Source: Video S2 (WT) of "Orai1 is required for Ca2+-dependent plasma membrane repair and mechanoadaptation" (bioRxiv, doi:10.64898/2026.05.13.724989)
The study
The authors use cultured human triple-negative breast cancer cells to test what the caveolae-associated protein EHD2 and the plasma membrane calcium channel Orai1 do in membrane repair and in responses to mechanical force.

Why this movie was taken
It is the wild-type member of a set that also includes EHD2, Orai1 and CAV1 knockouts and a mouse-EHD2 rescue. An MDA-MB-231 cell transiently expresses R-GECO1.2 (red, brighter when cytoplasmic calcium rises). An atomic force microscope presses a pyramidal-tipped microcantilever onto one spot of the cell (maximum force 100 nN, each indentation held 20 s, 37 °C) during confocal imaging. Single panel; the cantilever itself is not labelled. The printed clock runs from -58 to 59 s; zero is probably the indentation, but this is not stated. Some of the file's 10 frames appear to be repeats. Scale bar 5 µm.

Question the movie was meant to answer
Does the cytoplasmic calcium signal change around the time of a local indentation, and if so when, where and for how long?

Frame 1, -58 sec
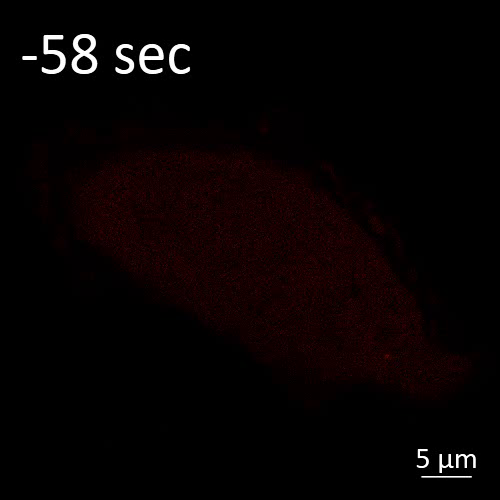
The cell is at rest, holding its cytoplasmic calcium low about a minute before clock zero. In resting mammalian cells, pumps in the plasma membrane and endoplasmic reticulum (ER) keep free calcium near 100 nM against roughly millimolar levels outside, so even a brief opening in the membrane or its channels lets calcium rush in. R-GECO1.2 reports this directly: calcium binding to its calmodulin domain brightens the fluorophore. Here the sensor is faint and nearly even through this elongated MDA-MB-231 cell, roughly 40 µm long, with no hotspot, wave or gradient that would suggest a leak or spontaneous release. The slightly brighter speck near the tapered end is too small to read as a calcium event, and the nucleus does not stand out from the cytoplasm.

The cantilever will press one spot, which may stretch or tear the membrane. Calcium could then enter through a wound, through mechanosensitive channels, or through Orai1, which in other work opens when ER stores empty; the stores themselves could also release it. In other cells, such entry triggers membrane repair, and caveolae, whose necks EHD2 stabilises, can flatten to buffer tension. This single sensor shows when and where calcium rises, but not by itself which route it takes.

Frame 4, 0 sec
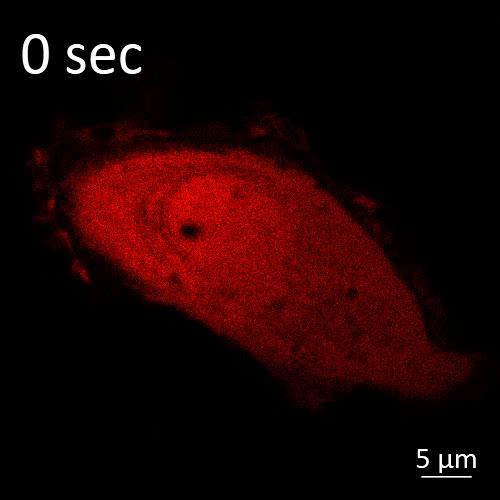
The cell has lost its low resting calcium: R-GECO1.2 stays faint and flat at -39 and -19 s, then at 0 s shines about five times brighter, from end to end. The outline is almost unchanged, so a shape or focus change is unlikely to explain the rise. The blunt half is brightest, about sevenfold above rest around its centre, and the signal falls to about threefold in the tapered half. Because the resting signal was nearly even, this slope suggests that calcium enters or is released mainly in the blunt half and spreads from there.

A sensor-free spot about 2 µm wide sits within that bright region, with faint curved bands beside it. The place showed no dark spot in the three resting frames, so it is most likely where the tip displaces cytoplasm rather than an old vacuole or nucleolus. Knockout cells in the same set also gain such a spot at 0 s, which supports reading zero as contact.

Buffered calcium diffuses slowly over tens of micrometres, so a rise this wide probably needs heavy influx, through a tear or channels, or amplification by ER release. The onset falls within the 19 s before this frame; that gap hides its exact start and any wave, and membrane rupture is not shown.

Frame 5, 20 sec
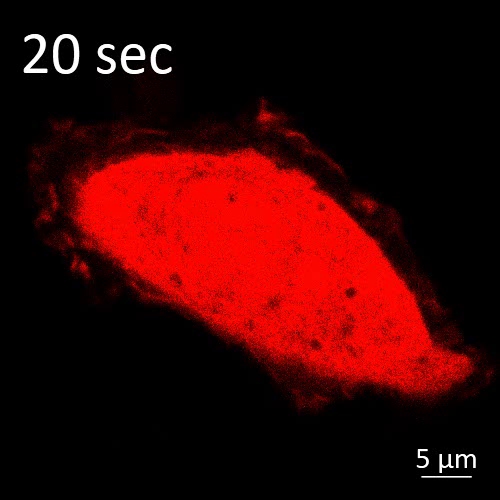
Calcium stands higher throughout the cell than at 0 s, so over this interval entry or release has outweighed removal, although the peak may already have passed between the two frames. R-GECO1.2 reaches at least tenfold its resting signal, most dramatically in the tapered half that lagged at 0 s, which climbs from about threefold to about tenfold. The rise now involves the whole cell almost evenly. About a quarter of the signal is clipped at maximum, mostly toward the centre and blunt half, which hides the true peak and any remaining gradient.

The 2 µm sensor-free spot has filled in, while smaller dark spots, probably vesicles or other organelles that exclude the sensor, stay in place. That fits a dent released as the tip withdraws after its 20 s hold; in knockout cells of the same set the equivalent spot also lasts about 20 s.

A sustained leak, open channels such as Orai1, or ER release could each feed this rise. The cell body keeps its general shape and shows no obvious sensor loss, arguing against gross rupture, but a small tear remains possible. Resealing cannot be judged yet. The thin margin shows changing folds, probably ruffles.

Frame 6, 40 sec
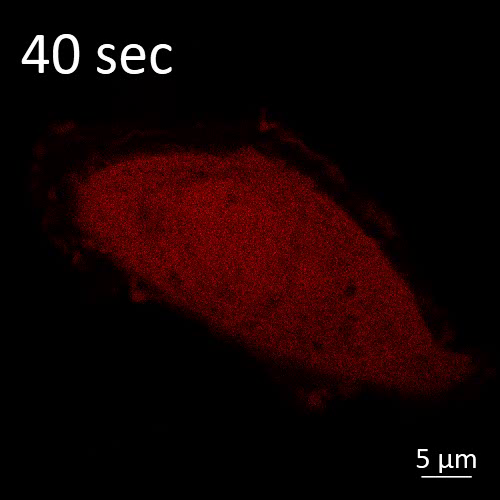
The cell is now clearing its calcium: removal has overtaken entry and release, so R-GECO1.2 falls from at least ten times its resting signal to about three and a half times within 20 s. The drop spans the whole cell, with no small, sharp hotspot at the former contact spot to mark a continuing leak. Plasma membrane and ER pumps, probably helped by mitochondria, work throughout the cytoplasm and would produce this broad decline once the source weakens. Recovery is clearly incomplete.

A broad oval in the blunt half, which includes the former contact spot, lags: it is still about four and a half times its resting signal, against three to three and a half at the two ends. Its oval shape suggests the nucleus, where calcium declines more slowly than in the cytoplasm in heart muscle cells (PMC6373492); a weak remaining source there would look similar.

The outline and several organelle-sized dark spots stay in place, so a focus shift is unlikely. Sensor escape or bleaching could contribute, but neither readily explains such a steep fall straight after strong brightening.

Resealing of a small tear would fit this timing, but so would closure of mechanosensitive or Orai1 channels, or the end of ER release. The thin margin keeps rearranging its folds, suggesting that its actin remains active.

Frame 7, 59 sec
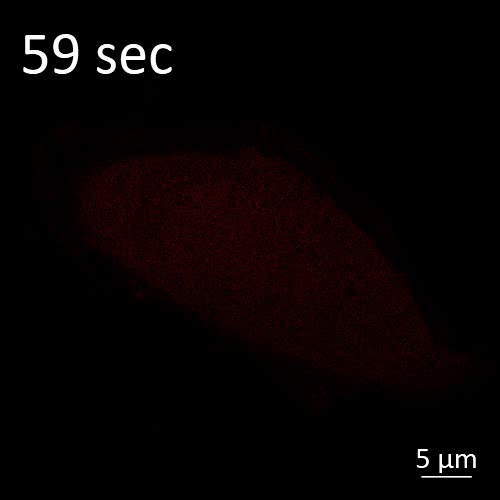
The cell has brought its calcium most of the way back to rest: R-GECO1.2 falls from a moderate glow to barely visible, and its cell average now matches -58 s. The decline spans the whole cell, as expected when distributed pumps keep clearing calcium after the source has weakened or stopped. The recovery is uneven, however. The two ends are at or slightly below their starting signal, while the central oval in the blunt half is still about a third above its own, continuing the lag seen at 40 s. Slow nuclear clearance would explain this, but a weak local source or an uneven change in sensor would too. R-GECO1.2 binds calcium with micromolar affinity, so a small residual rise or slow leak elsewhere could go unseen.

The cell body keeps its outline, and a dark organelle-sized spot in the tapered half stays in place, so collapse or defocus is unlikely. With millimolar calcium outside, a large open tear could hardly allow this recovery, so any wound has probably resealed or become very small. Channel closure without a tear fits equally well, and sensor loss or bleaching could contribute to the dimness.

The cell-wide transient began within the 19 s before 0 s, was still strong at 40 s and had largely ended by 59 s; its exact onset and entry route remain unseen.

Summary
A resting cell keeps cytoplasmic calcium low by pumping it out and into the ER, so a brief opening in its membrane or stores produces a large signal. From -58 to -19 s this MDA-MB-231 cell was at rest, with R-GECO1.2 faint, nearly even and flat in time. By 0 s calcium was high throughout, most strongly in the blunt half, where a new 2 µm sensor-free spot most likely marks the tip. By 20 s that spot had filled in, yet the signal was higher still, at least tenfold above rest, nearly even and clipped over about a quarter of the cell. Removal then overtook supply: the signal was about three and a half times rest at 40 s and near its starting average at 59 s, with an oval region in the blunt half lagging. From 79 to 118 s the cell stayed quiet, with no second rise. The cell body kept its outline, so gross rupture is unlikely. A small tear that resealed, channels that opened and closed, and ER release, alone or together, all fit this transient. The movie shows neither the wound nor the route.

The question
Largely answered. Cytoplasmic calcium does change: it is low at -58, -39 and -19 s, high at 0 s, highest of the frames at 20 s, falling at 40 s and near baseline at 59 s. The ten frames are all different, about 20 s apart, and run to 118 s. The rise is cell-wide but at 0 s is strongest around the probable contact spot, about sevenfold there against threefold in the tapered half. It lasts more than 40 s and has largely ended by 59 s. The signal then sinks to about two thirds of its starting level by 118 s. Slow fading before contact, about 2% per frame, explains part of that; sensor loss, extra bleaching or a small focus change could explain the rest. The onset lies in the 19 s before the 0 s frame, so its delay after contact is unknown. Clipping at 20 s hides the true peak. In CAV1, EHD2 and ORAI1 knockout cells filmed every 5 to 7 s, a similar spot appears at 0 s and lasts about 20 s, and the main calcium rise follows by 5 to 7 s. That supports indentation as the trigger here, but the set shows single recordings and does not prove it.

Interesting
First, calcium is higher at 20 s, after the probable dent has vanished, than at 0 s. In the three knockout movies it peaks within 10 s and is already falling while the spot remains. In this wild-type cell, entry or ER release may outlast the force, or withdrawal may itself injure the membrane. The ORAI1-knockout cell still shows a roughly tenfold transient, so Orai1 is not strictly required in that cell. Confidence is moderate, because there is one recording per genotype and sampling here is coarse. Repeated faster imaging synchronised with the force trace, with calcium-free medium or ER depletion, would test this.

Second, curved dark bands near the contact spot at 0 s partly persist at 20 s and border the oval that stays brightest from 40 s on. This may be the nucleus, with organelles along its edge, so the tip may have pressed over or beside it. Calcium also leaves the nucleus slowly in heart muscle cells (PMC6373492). The oval remains relatively brighter even at 118 s, so uneven sensor or focus may contribute. Confidence is low to moderate; nuclear and ER markers would show it.

Third, marginal folds rearrange, and at 40 s a small loop-like projection stands out beside the blunt half. It could be an ordinary ruffle, a forming macropinosome or calcium-triggered membrane remodelling. Confidence is moderate for movement, low for cause. Imaging membrane and actin markers with and without indentation or calcium chelation would separate these.

